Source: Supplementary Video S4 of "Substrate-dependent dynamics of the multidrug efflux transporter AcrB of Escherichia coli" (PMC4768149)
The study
The authors use TIRF microscopy of living Escherichia coli to follow GFP-tagged inner-membrane drug pumps. Two related pumps, AcrB and AcrD, share the same partner proteins, AcrA and the outer-membrane channel TolC. AcrD is induced by indole. The authors ask how these three-part efflux complexes assemble and behave.

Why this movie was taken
It tests the effect of a drug exported by AcrB but not by AcrD. Cells of strain MBRT02 carry acrD-gfp on the chromosome under its native promoter, induced with 4 mM indole for 2 h. Left: no chloramphenicol. Right: with 4.9 µM chloramphenicol. The grey-scale signal is AcrD-GFP; bright spots are fluorescent foci near the coverslip. Cells sit on a poly-lysine-coated coverslip. Acquired at 30 frames per second (33 ms exposure); no clock is printed, and it is not stated whether the file keeps every acquired frame. GFP can bleach during imaging. Scale bar 1 µm.

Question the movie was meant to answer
How do AcrD-GFP foci behave over time in each panel, and does their movement differ with and without chloramphenicol?

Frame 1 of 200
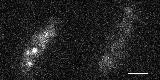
AcrD is an inner-membrane pump that, like its relative AcrB, works as a trimer and uses the proton gradient to drive drugs out. To export across the whole envelope it must join the periplasmic adaptor AcrA and the outer-membrane channel TolC. In other work, outer-membrane proteins barely diffuse, so a pump docked to TolC should be held nearly still, while an unpartnered pump should wander in the inner membrane. Movement of AcrD-GFP is therefore an indirect readout of assembly. Chloramphenicol tests competition: if AcrB engages the shared AcrA and TolC when it has substrate, AcrD may lose partners and move more freely. The drug also blocks translation, which could alter the membrane or AcrD levels independently.

Both indole-induced cells now carry AcrD in the membrane facing the coverslip. The untreated cell concentrates it in a few foci, two side by side and one near the adjacent pole, with a looser patch in the other half; each could hold one or several pumps. The chloramphenicol-treated cell shows a dimmer, more even signal, slightly stronger near its ends, without a clear focus. That could mean dispersed pumps, fewer pumps, bleaching or poorer contact with the coverslip. A single 33 ms exposure cannot show mobility.

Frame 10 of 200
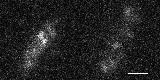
AcrD in the untreated cell keeps its places while the brightness shifts between them. AcrD near the adjacent pole shows at the same spot in every frame, and the edge member of the paired foci persists more weakly. The brighter inner member fades, flares once about midway, then dims again, while the strongest AcrD signal appears at spots nearer mid-cell, about 0.7 µm away. The cell outline stays put, so the cell itself has not moved. If every frame was kept, this took about 0.3 s. In the study's companion movie of AcrB without TolC, foci move only about 0.1 µm in that time, so one focus probably did not travel this far; different pumps becoming docked or visible, including by GFP blinking, fit better.

The chloramphenicol-treated cell remains dim, but AcrD stays within about 0.1 µm at one spot beside a pole and forms a faint focus near mid-cell in the last few frames. Some local clustering therefore occurs with the drug too. So far, the movie shows no clear difference in mobility between the cells.

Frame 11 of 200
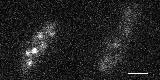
AcrD in the untreated cell again shows several foci at once, including two side by side and one near the adjacent pole, much like the opening layout. Some pumps may therefore be held at these sites, perhaps docked to AcrA and TolC, with a signal that comes and goes. The brightest AcrD spot now lies about 0.7 µm from the strongest mid-cell focus of the previous frame. In the study's companion movie of AcrB without TolC, foci move only about 0.04 µm in 33 ms, so if the frames are consecutive, one pump did not make that jump. Different pumps or GFP blinking fit better. The mid-cell spots do not empty either: one of them keeps its AcrD at the same place.

In the chloramphenicol-treated cell, AcrD keeps its faint focus near mid-cell at almost the same place while the polar patches look more diffuse. At least one site therefore persists briefly with the drug; a mobility difference is still unproven.

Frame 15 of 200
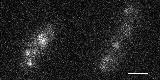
AcrD in the untreated cell stays at its sites while each changes brightness separately. The focus near the adjacent pole keeps almost the same spot in every frame, about 0.13 s if none were skipped. The brighter, inner member of the paired foci fades within two frames, while its partner nearer the cell edge dims and is bright again at the end. If an inner pump had undocked, it should have moved only a small fraction of the focus width between frames, so GFP blinking explains such quick fading more easily. The focus in the other half brightens and holds for about three frames; AcrD then also lights up about 0.3 µm nearer mid-cell, so what looks like one spreading patch is probably two neighbouring sites.

With chloramphenicol, AcrD keeps its mid-cell focus within roughly 0.1 µm throughout, while the surrounding patches flicker. Over so short a time even an unpartnered pump may move less than 0.1 µm, so this hold does not show docking.

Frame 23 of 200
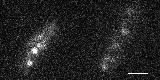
AcrD in the untreated cell now returns repeatedly to a few preferred sites. The signal in the other half gives way to bright AcrD at neighbouring sites along the mid-cell edge. The brightest signal then appears at the inner paired site, jumps back about half a micrometre within a frame, and twice more re-forms at the paired site, which is bright at the end. Such jumps are too long for one diffusing pump at 30 frames per second, so probably different pumps light up in turn, through brief docking or GFP blinking. The inner site's loss was not lasting, so bleaching alone cannot explain it. AcrD near the adjacent pole stays within about 0.1 µm, though its brightness varies.

With chloramphenicol, AcrD keeps its mid-cell focus in place until it fades, while a second site toward one pole sharpens and holds. Near the opposite pole, two AcrD spots about 0.5 µm apart take turns being brightest. AcrD is thus locally confined in both cells on this 0.27 s scale, too short to show slow wandering.

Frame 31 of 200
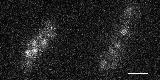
AcrD in the untreated cell now lights less at its strongest sites, then returns there. The bright member of the paired foci holds for one more frame, then the signal shifts across mid-cell, briefly as a streak about 0.6 µm long. That is too long for one pump in a 33 ms exposure, so several pumps probably contribute. A focus near the mid-cell edge comes and goes at one place, and by the end AcrD lies side by side at the paired site again, more weakly. AcrD near the adjacent pole stays put for about 0.2 s if no frames were skipped, then fades in place, which fits blinking or bleaching better than slow drift.

With chloramphenicol, the second site, toward one pole, keeps AcrD within about 0.1 µm throughout, roughly 0.27 s, and a weak mid-cell spot is visible again at the end. In the study's companion movie, AcrB without TolC also moves only about 0.1 µm in that time. This steady focus therefore neither shows nor excludes release of AcrD from its partners.

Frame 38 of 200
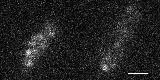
AcrD in the untreated cell is held at fixed sites whose signal rises and falls. The paired site's member nearer the cell edge stays within about 0.1 µm, though it weakens midway. AcrD near the adjacent pole brightens again, dims, then recovers at the same spot, so bleaching alone cannot explain the fading I noted before; blinking or pumps leaving and re-docking fit better. Between these episodes AcrD spreads through mid-cell and flares there for one frame, too briefly to track as one pump.

With chloramphenicol, the second site holds its AcrD almost to the end, then fades abruptly in place. Including the earlier frames, it lasted about 0.5 s if none were skipped. A pump as mobile as AcrB without TolC in the companion movie would typically move only about 0.15 µm in that time, so this hold is not good evidence of docking. AcrD at the opposite pole meanwhile gathers into a focus, though the curved pole itself may limit movement.

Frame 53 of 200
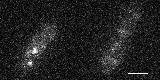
AcrD in the untreated cell lights up in turn at a small set of fixed sites, the clearest sign so far that something stationary holds it there. The paired site's edge member is bright first, then its inner neighbour about 0.3 µm away, then both, with two more spots toward the other half. Most of these dim while AcrD near the adjacent pole flares, yet the same sites reappear, each within about 0.1 µm, over roughly 0.5 s if no frames were skipped. Nearly immobile TolC could mark such sites, with pumps docking and leaving, but blinking GFP in lasting complexes fits better, because a released pump should drift off over several frames, not vanish within one. Apparent jumps are therefore probably site switching, not travel.

With chloramphenicol, AcrD's polar focus soon spreads into a diffuse patch. A spot inward from that pole keeps returning within about 0.1 µm, and a weaker patch in the other half also recurs. AcrD here is a mixture: some signal disperses while some stays local, and the dim signal makes foci harder to follow.

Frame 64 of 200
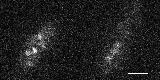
AcrD in the untreated cell returns almost at once to the inner member of the paired site. It is nearly dark there for one frame at the start, then present within about 0.1 µm for roughly 0.33 s if none were skipped, though it weakens midway. A dark frame between bright ones suggests GFP blinking in a pump that stayed put. The neighbouring sites switch instead. AcrD near the adjacent pole fades while the edge partner lights up, then the two swap back, and swap again more weakly at the end. They lie about 0.55 µm apart, too far for one pump in about two frames, so independent blinking or exchange fits better than shuttling.

With chloramphenicol, AcrD looks diffuse in single frames, but a mid-cell focus and one toward a pole recur within about 0.1 µm, and at the end a row of spots merges into a band about 0.8 µm long. At the other pole, AcrD now gathers roughly 0.3–0.4 µm across the cell from its opening spot, then fades. AcrD has therefore changed place there, by movement or by one focus replacing another.

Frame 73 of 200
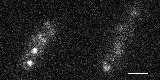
AcrD in the untreated cell loses brightness and then regains it at the same two places, which further supports fixed holding sites. The inner member of the paired site weakens as AcrD near the adjacent pole flares. The near-pole focus then almost vanishes while the inner one stays weakly visible, before both return as compact foci about 0.7 µm apart, each within roughly 0.1 µm of where it began about 0.3 s earlier if no frames were skipped. The edge partner shows briefly but is dark at the end. Recovery rules out bleaching alone; pumps re-docking at stationary TolC, or GFP blinking in complexes that never came apart, would both fit. Both cells dim by about 15–20% in the faintest frame, so a brief change in focus or illumination may contribute.

With chloramphenicol, AcrD's band breaks up quickly, but a blurred patch at its inner end persists within about 0.2 µm. A focus then brightens at the nearer pole, with a weaker one at the opposite pole. AcrD still gathers locally with the drug, although polar curvature could contribute.

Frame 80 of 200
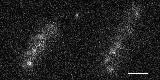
AcrD in the untreated cell again leaves two sites dim and then reoccupies or re-lights them, so whatever marks those sites outlasts the dark phase. The inner member of the paired site and the focus near the adjacent pole both fade while a compact AcrD spot appears about 0.8 µm away near mid-cell. That sharp spot argues against loss of focus, which I had offered for the earlier dip. Both sites then return, the inner one flaring before it disperses again. The near-pole focus reappears within about 0.1 µm and persists to the end, about 0.23 s after the start if no frames were skipped. Re-docking at stationary TolC or blinking of intact complexes would both explain this.

With chloramphenicol, AcrD keeps a weak cluster near one pole, but its brightest point shifts about 0.2 µm, and a brief chain of spots forms inward from it. This suggests slightly looser confinement than at the untreated cell's near-pole site, though dim foci are also located less precisely.

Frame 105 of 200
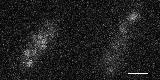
AcrD near the pole of the untreated cell stays in one place while its brightness varies. Its focus recurs within about 0.1 µm through this 0.8 s, if no frames were skipped, with one nearly dark frame near the end from which it recovers at once. A pump as mobile as AcrB without TolC in the companion movie would typically move about 0.2 µm, so this interval alone suggests holding; the site has been lit since the opening, which makes docking to nearly immobile TolC a reasonable guess. Other sites alternate: the inner paired site flares and dims, AcrD in the other half is bright for much of the middle, then a compact spot appears at the mid-cell edge and soon blurs.

With chloramphenicol, AcrD moves. The focus at the opposite pole brightens and shifts about 0.3 µm toward mid-cell over roughly 0.7 s, and the nearer polar focus drifts sideways before fading. A weak patch near mid-cell instead stays within about 0.1–0.15 µm for over half a second before spreading. The untreated cell's sites show no such drift, the first clear sign that some AcrD is less tethered with the drug.

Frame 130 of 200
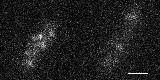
AcrD near the adjacent pole of the untreated cell stays held while pumps elsewhere change sites. Its focus returns within about 0.1 µm throughout this 0.8 s, extending the use of that site to about 4.3 s since the opening if no frames were skipped. It brightens, then ends weaker, so the place lasts longer than any one brightness level, as expected if GFP blinks, or pumps exchange, at stationary TolC. Both members of the paired site light up together several times early on, then fade. Compact AcrD spots then appear about 0.8 µm away in the other half; different pumps becoming docked or visible there seems likelier than one travelling.

With chloramphenicol, AcrD's focus at the opposite pole stays bright for more than half a second, moving only about 0.1 µm, then broadens into two weaker spots. A spot inward from it drifts 0.15–0.2 µm before vanishing, and another appears near mid-cell. AcrD can thus stay local for a while with the drug, but its foci shift or split instead of relighting at one fixed place.

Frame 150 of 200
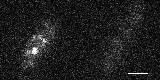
AcrD in the untreated cell keeps relighting the same sites, as expected if something nearly immobile, perhaps TolC, marks them. The inner member of the paired site returns and stays within about 0.1 µm at each time checked for roughly 0.43 s if no frames were skipped, weakening before it flares to its brightest at the end. AcrD at the mid-cell edge, about 0.65 µm away, peaks during that weakening. One pump is unlikely to cover that gap in 0.1 s, so exchange of pumps or GFP blinking fits better. AcrD near the adjacent pole fades and recovers in place, extending that site's use to about 5 s, though it is diffuse at the end.

With chloramphenicol, AcrD loses its mid-cell spot early. The patch at the opposite pole condenses into a bright focus, shifts about 0.2 µm within some 0.2 s, then disperses, leaving no clear focus. This favours weaker holding with the drug, although pumps replacing one another could mimic drift, and GFP bleaching may add to the dimness.

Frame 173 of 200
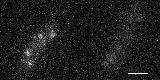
AcrD in the untreated cell keeps relighting established sites, even as its flare at the inner paired site subsides. That site remains recognisable within about 0.1 µm for another 0.5 s if no frames were skipped, while its edge partner brightens and AcrD at the mid-cell edge flares repeatedly. The inner signal then blurs and the edge partner dominates, so exchange or GFP blinking at separate sites still fits. AcrD near the adjacent pole dims and recovers in place, extending that site's use to about 5.7 s. A spot in the other half returns within about 0.1 µm, probably another site where pumps can be held, perhaps by TolC.

With chloramphenicol, AcrD is diffuse for about half a second, then forms a compact focus just off mid-cell that holds within about 0.1–0.15 µm for roughly 0.25 s and fades in the last frame. A blurred patch toward one pole remains. Bleaching therefore has not made foci undetectable, and the drug does not abolish clustering. Such a short hold says little about docking, because an unpartnered pump would move only about 0.1 µm in that time.

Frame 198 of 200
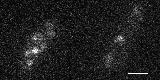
AcrD in the chloramphenicol-treated cell drifts. Its mid-cell focus is present for most of this 0.8 s if no frames were skipped, blurring briefly and brightening, while it moves about 0.3 µm along the cell. The cell ends and a fainter patch toward one pole keep their places, so the cell itself has not moved. In the study's companion movies, AcrB foci without TolC typically move about 0.2 µm in 1 s, while those with TolC stay within about 0.06 µm. This AcrD therefore behaves more like a pump without TolC, as expected if AcrB has taken the shared partners, although that loss is not seen directly.

In the untreated cell, AcrD flares in the other half, disperses, then relights the inner paired site, which dims and returns within about 0.1 µm. By the end its edge partner and the near-pole site are back too, extending the latter's use to about 6.5 s. Stationary sites with blinking GFP or pump exchange still fit best.

These two cells now differ in mobility: AcrD relights fixed sites without the drug and wanders slowly with it. Whether that holds generally needs tracking in many cells.

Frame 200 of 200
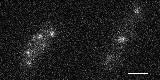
AcrD in the untreated cell changes brightness among its established sites once more, within about 0.07 s if no frames were skipped. The inner paired site weakens and then loses its focus, while the edge partner, about 0.3 µm away, blurs and then sharpens. Two foci also stand out in the other half, at places lit before, one where AcrD was only diffuse two frames earlier. AcrD near the adjacent pole dims in place. Such rapid, scattered changes fit GFP blinking better than one pump travelling, or pumps leaving, which would take longer.

With chloramphenicol, AcrD's mid-cell focus stays within about 0.1 µm over these two frames, too short a time to reveal its slow drift, and a diffuse polar patch condenses into a compact focus. Two frames are too few to show whether the new focus moves.

The movie thus ends with AcrD at its original sites in the untreated cell and at shifted positions in the treated one. In this pair, that fits reduced docking with the drug, but AcrA, TolC and AcrB are not seen directly.

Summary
AcrD is a proton-driven inner-membrane pump that needs AcrA and TolC to export across the whole envelope. TolC is expected to be nearly immobile, so a docked AcrD should stay put while an unpartnered one wanders. Times assume every frame was kept (200 frames, about 6.6 s).

In the untreated cell, AcrD-GFP keeps lighting about eight fixed sites over a diffuse pool. The near-pole and inner paired sites stay within about 0.1 µm from frame 1 to 200, with only brief dark spells. Brightness changes from frame to frame, independently at each site, so apparent jumps of 0.5–0.8 µm are site switching, not travel.

With chloramphenicol, AcrD is about half as bright. Its foci stay within 0.1 µm for at most about 1.8 s, then fade, are replaced or drift: a polar focus moves about 0.3 µm toward mid-cell (frames 82–102), and the last mid-cell focus moves about 0.3 µm (frames 174–198).

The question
For this pair, yes: foci flicker in place without the drug and wander slowly with it. Averaged over five frames, AcrD foci move at roughly 0.001 µm²/s untreated and 0.007–0.008 µm²/s with chloramphenicol. The companion movies give a scale: AcrB with TolC is at or below about 0.001, and AcrB without TolC about 0.01 µm²/s. The bright-site pattern is largely kept after 100 frames in the untreated cell and mostly lost in the treated one. Dimness does not explain this, since fading the untreated signal to the treated level leaves its sites fixed. This fits AcrD losing partners to AcrB. Treated foci held for 0.5–2 s do not prove docking, because AcrB without TolC also pauses that long. It is one cell per condition with few tracks, so tracking many cells is needed.

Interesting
1. AcrD sites outlast their dark phases in the untreated cell (frames 1–200). I am confident of the recurrence and think GFP blinking in lasting complexes likelier than exchange: a pump leaving at the speed seen without TolC moves only about 0.04 µm per frame, too little to empty a focus at once. A faster pool would be missed. Label TolC and AcrD in two colours, repeat in ΔtolC and ΔacrA cells, and measure blinking in fixed cells.

2. Some AcrD stays local for 1–2 s despite chloramphenicol (the mid-cell focus in frames 56–110). Either some partners remain free for AcrD, or slow diffusion simply leaves it there; this movie cannot tell. Vary the drug dose, and repeat in ΔacrB and ΔtolC cells.

3. The chloramphenicol-treated cell is dimmer from frame 1, and both cells lose only about a quarter of their signal, so bleaching during this movie is not the cause. Blocked translation could have reduced AcrD, but drug timing, coverslip contact and cell-to-cell variation are equally plausible; confidence is low. Compare AcrD-GFP by immunoblot and whole-cell fluorescence, and test an AcrB substrate that does not block translation.

